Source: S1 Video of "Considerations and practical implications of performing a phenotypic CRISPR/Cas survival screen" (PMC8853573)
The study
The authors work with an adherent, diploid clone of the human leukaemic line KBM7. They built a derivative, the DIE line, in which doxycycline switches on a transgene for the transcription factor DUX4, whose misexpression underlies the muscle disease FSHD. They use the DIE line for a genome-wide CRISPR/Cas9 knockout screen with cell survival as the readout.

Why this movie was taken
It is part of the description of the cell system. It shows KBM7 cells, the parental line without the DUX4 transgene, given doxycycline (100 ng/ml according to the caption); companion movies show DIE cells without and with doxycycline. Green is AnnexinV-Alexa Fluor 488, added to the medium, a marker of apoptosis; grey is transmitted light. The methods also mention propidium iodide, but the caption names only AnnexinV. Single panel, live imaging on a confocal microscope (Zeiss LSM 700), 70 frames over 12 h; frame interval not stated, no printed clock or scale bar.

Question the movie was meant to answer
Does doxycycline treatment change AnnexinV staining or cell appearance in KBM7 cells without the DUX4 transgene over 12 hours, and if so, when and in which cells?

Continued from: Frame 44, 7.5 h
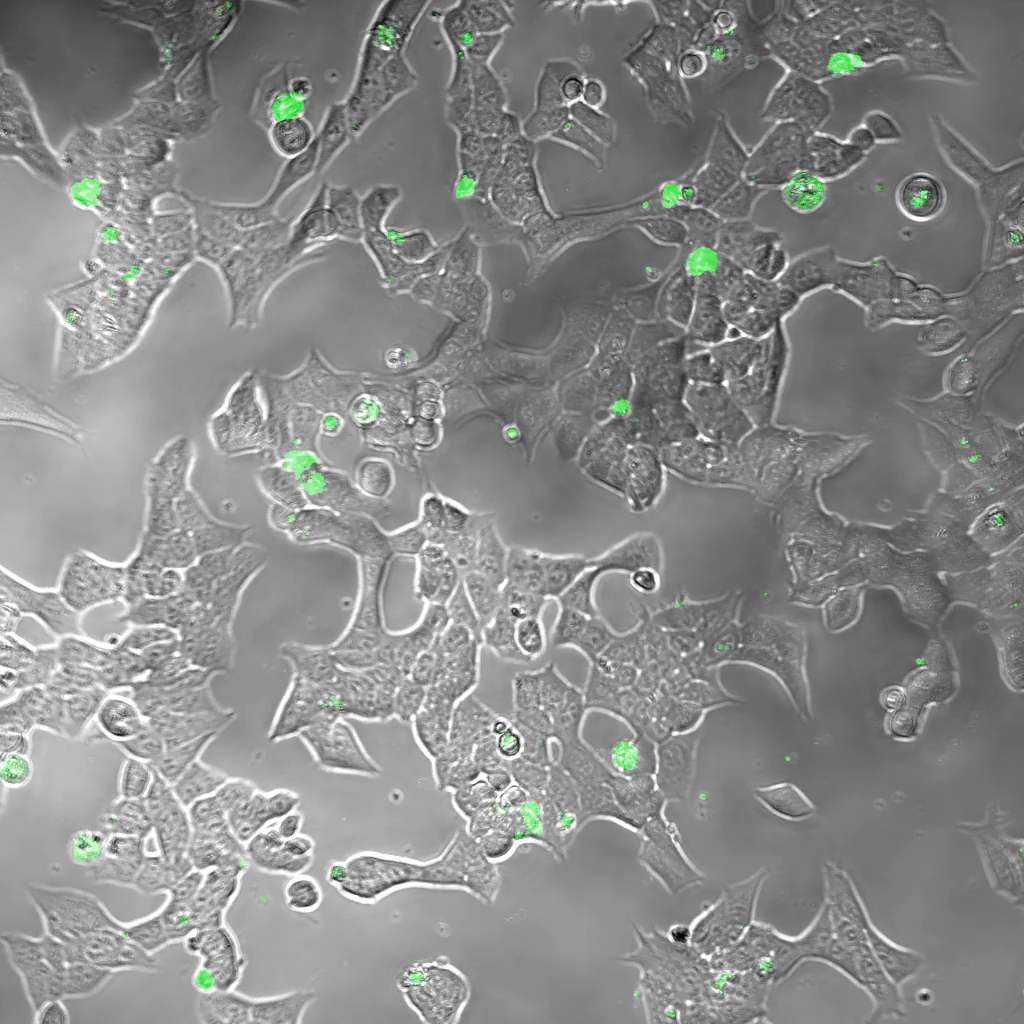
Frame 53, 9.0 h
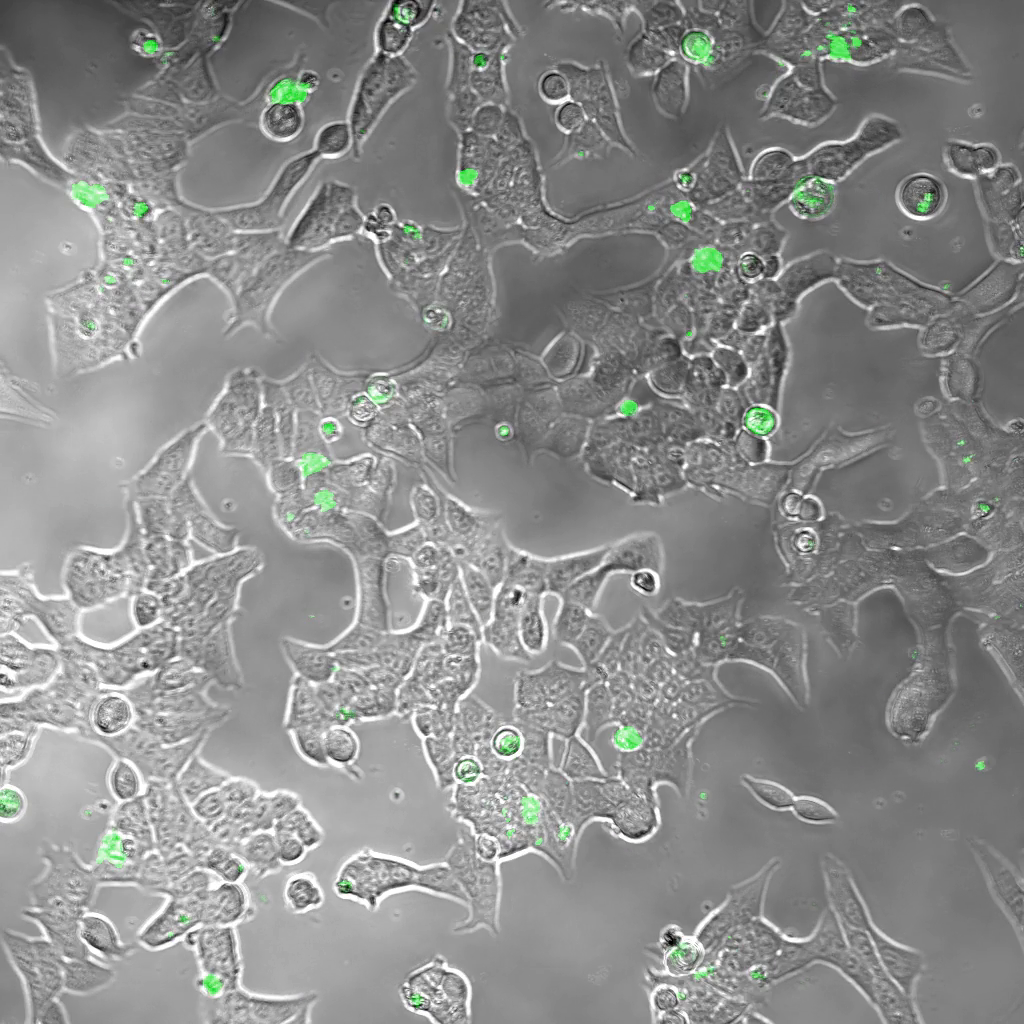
New apoptosis picks up again in the KBM7 cells, but it remains scattered among cells that still divide: substantial AnnexinV-positive bodies rise from about 17 to 22. At the right edge of the central island, a cell blebs unlabelled at 8.0 h, gains AnnexinV by 8.2 h and is a bright-rimmed sphere by 8.5 h. Near the top of the upper right islands, a cell that was bubbly at 7.3 h labels by 7.8 h and then fills. The long-rounded lower central cell becomes a fully labelled sphere by 7.8 h, a second cell beside it blebs and labels by 8.2 h, and a lower right cell labels from 8.5 h. At least two more blebbing bodies are unlabelled at 9.0 h, probably in the lag before scrambling or leakage becomes detectable. One further labelled body, at upper left by 8.3 h, drifts in rather than dying in view. A mild cumulative drug or light effect remains possible.

The isolated spindle cell shows division most clearly: it rounds by 7.8 h, pairs by 8.3 h and spreads into two daughters joined at their tips by 9.0 h, perhaps by a midbody bridge. Another cell below the left central island pairs by 8.0 h; its daughters only partly spread and stay side by side. The rounded cell beside the large patch remains unlabelled and undivided after 5.5 h, suggesting arrest or detachment.

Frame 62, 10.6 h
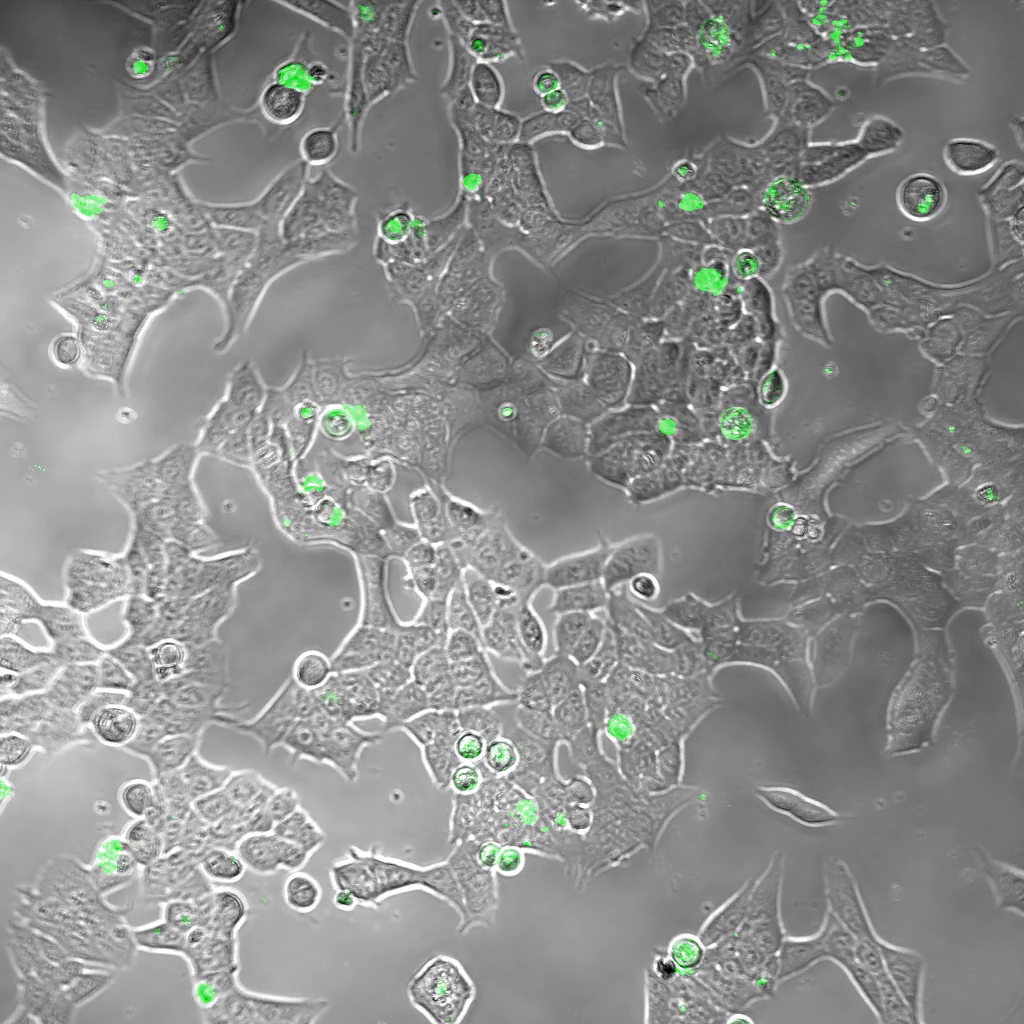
The second wave of scattered apoptosis continues in the KBM7 cells, with substantial AnnexinV-positive bodies rising from about 22 to 27, so the deaths seen since about 8 h are not a brief burst. A blebbing, unlabelled body left of the upper central island labels by 9.6 h, and a cell in the upper right part of the central island that had been lumpy since the start blebs and labels by 9.2 h. In the top-centre group, two round neighbours turn bubbly by 9.4 h, stay unlabelled to 10.1 h, then bind AnnexinV by 10.4 h, repeating the same lag. In the lower central island, a touching pair at the lower edge labels together by 9.7 h, and another cell labels by 9.9 h beside a corpse that labelled at 8.2 h. Older spheres at the top and in the upper central island turn granular by 10.4 h, probably late membrane rupture.

Most cells remain spread and AnnexinV-negative. A round pair at the left of the lower central island flattens by 9.4 h, and another cell there rounds up by 10.4 h. The isolated spindle's two daughters become one smooth body by 10.6 h that is still almost nine-tenths as long as the pair was, so they did not simply slide over each other: cytokinesis probably regressed, unless a boundary is unresolved. The rounded cell beside the large patch remains unlabelled and undivided. Cumulative stress from drug, light or crowding is possible; this movie cannot separate them.

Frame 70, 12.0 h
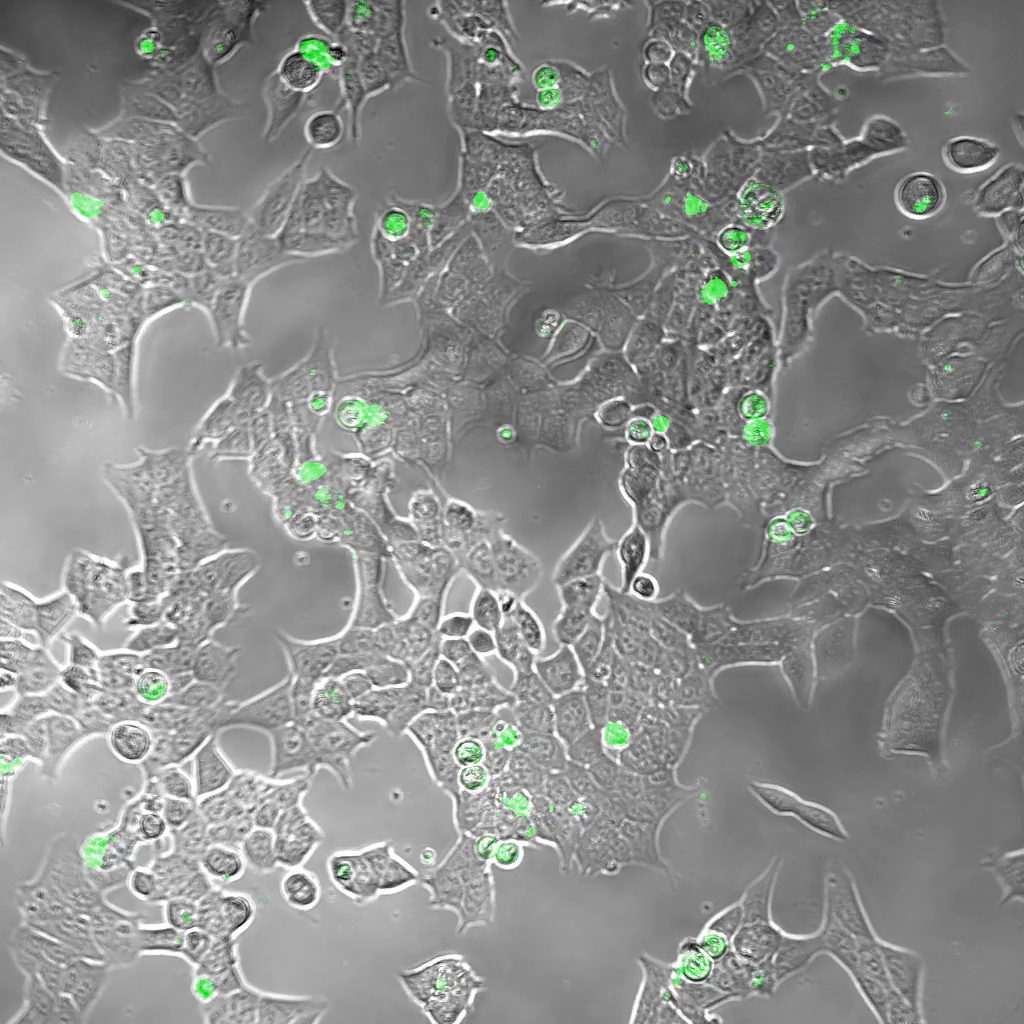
Scattered apoptosis continues in the KBM7 cells to the end. At least six bodies become AnnexinV-positive, mostly in the familiar order. Several lie against older corpses: right of the central island, a bubbly body labels by 11.0 h beside a sphere labelled since 9.2 h, and a shrunken cell at the island's right edge labels by 10.8 h beside one labelled since 8.2 h. A bubbly body in the left island labels by 11.1 h, and a lower right cell blebs at 11.0 h and labels soon after. In the upper right part of the central island, a cell turns bubbly by 11.5 h and labels by 11.8 h. At that island's lower edge, cells contract and bleb by 11.3 h, and one is a labelled sphere by 12.0 h. Its neighbours elongate and contact the lower island by 11.8 h, probably actomyosin-driven remodelling, perhaps helped by the dying cell's withdrawal.

The round cell left of the lower central island pairs by 10.8–11.0 h and its daughters flatten, and an upper central cell pairs at 11.0 h and flattens by 11.3 h, so division persists to the end. The rounded cell beside the large patch stays unlabelled.

Over 12 h, deaths accumulate without synchronous, population-wide loss: most cells remain spread and AnnexinV-negative. Doxycycline alone therefore causes no mass death, though a mild late contribution cannot be excluded without untreated KBM7 cells.

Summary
KBM7 cells in doxycycline form a dividing, shifting population with scattered death. Living cells hold phosphatidylserine on the inner membrane face, so AnnexinV in the medium cannot bind it. Over the first 0.7 h the cells divide with little change in AnnexinV, which already marks debris and patches on spread cells. From 1.0 h, single cells or pairs bleb, become AnnexinV-positive minutes to about an hour later, and end as spheres. This order fits caspase-driven apoptosis, although caspases were not measured. Substantial labelled bodies rise from about one at the start to 13 at 3.0 h, hold at 16–18 from 4.5 to 7.5 h, then climb to about 30 at 12.0 h. Corpses persist, and a few labelled bodies drift in; from about 5 h some corpses swell, fill with signal and collapse into granular patches, probably through late membrane rupture. Labelled material therefore accumulates faster than cells die. Cells meanwhile round, divide and respread, and islands remodel. At 12.0 h most cells are spread, attached and AnnexinV-negative.

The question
This movie answers the question largely, but not fully. AnnexinV-positive bodies rise in two waves, about 1.0–3.0 h and from about 8 h to the end, but only in scattered cells that bleb and round up; the 1.6, 6.1, 9.0 and 12.0 h frames show this. Most cells keep their spread form, and no synchronous collapse occurs, so doxycycline without the DUX4 transgene causes no mass death within 12 h. The companion movies sharpen this. DIE cells without doxycycline also gather scattered labelled bodies, about 6 rising to 43, whereas DIE cells with doxycycline round up across the field, and labelled bodies go from about 12 at 3 h to 65 at 6 h and around 80 at the end. The mass death thus needs both the transgene and the drug, while a slow background occurs without the drug. That background may include leaky DUX4 in DIE cells, fields differ, and light and probe act in all three movies, so a mild doxycycline effect on KBM7 cells remains open. Matched untreated KBM7 cells, with each death counted once, would settle it.

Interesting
1. Dead cells often lie in touching pairs at 12.0 h, but the pairs differ in origin. The top-centre pair (10.4–10.6 h), the lower central bottom pair (9.7 h) and the left island pair (about 3.0 h) label together, as dying sisters or one fragmenting cell would. At least four others label about two hours apart, for example 8.2 and 10.8 h at the central island's right edge. There, a neighbour effect, or corpses carried together by moving cells, fits better than a shared sister fate; chance in a crowded island is also possible. The timing is clear, kinship is not. Lineage tracking with a nuclear reporter would test it.

2. Cytokinesis may regress. The isolated spindle's daughters, joined at their tips at 9.0 h, become one smooth body by 10.6 h with nearly the pair's length, which argues against one lying over the other. The free lower left cell, two-lobed from 5.7 h, is one body by about 7.0 h, and the oval left cell passes through two and three lobes before spreading as what looks like one cell by 4.0 h. This could produce tetraploid cells in a diploid clone. Confidence is moderate for the spindle and low for the others; membrane and histone markers with DNA-content measurement would decide.

3. Some cells stay round for hours without dividing: one beside the large AnnexinV patch from 3.5 h, and a patched one at upper right from about 6.1 h. A third, in the lower central island, stays round from 0.0 h, blebs by 6.3 h and becomes a labelled sphere by 7.8 h, so prolonged rounding can end in death, though the other two survive to 12.0 h. Mitotic arrest or weak adhesion could explain this; confidence is good for persistence, low for cause. Histone imaging would distinguish them.

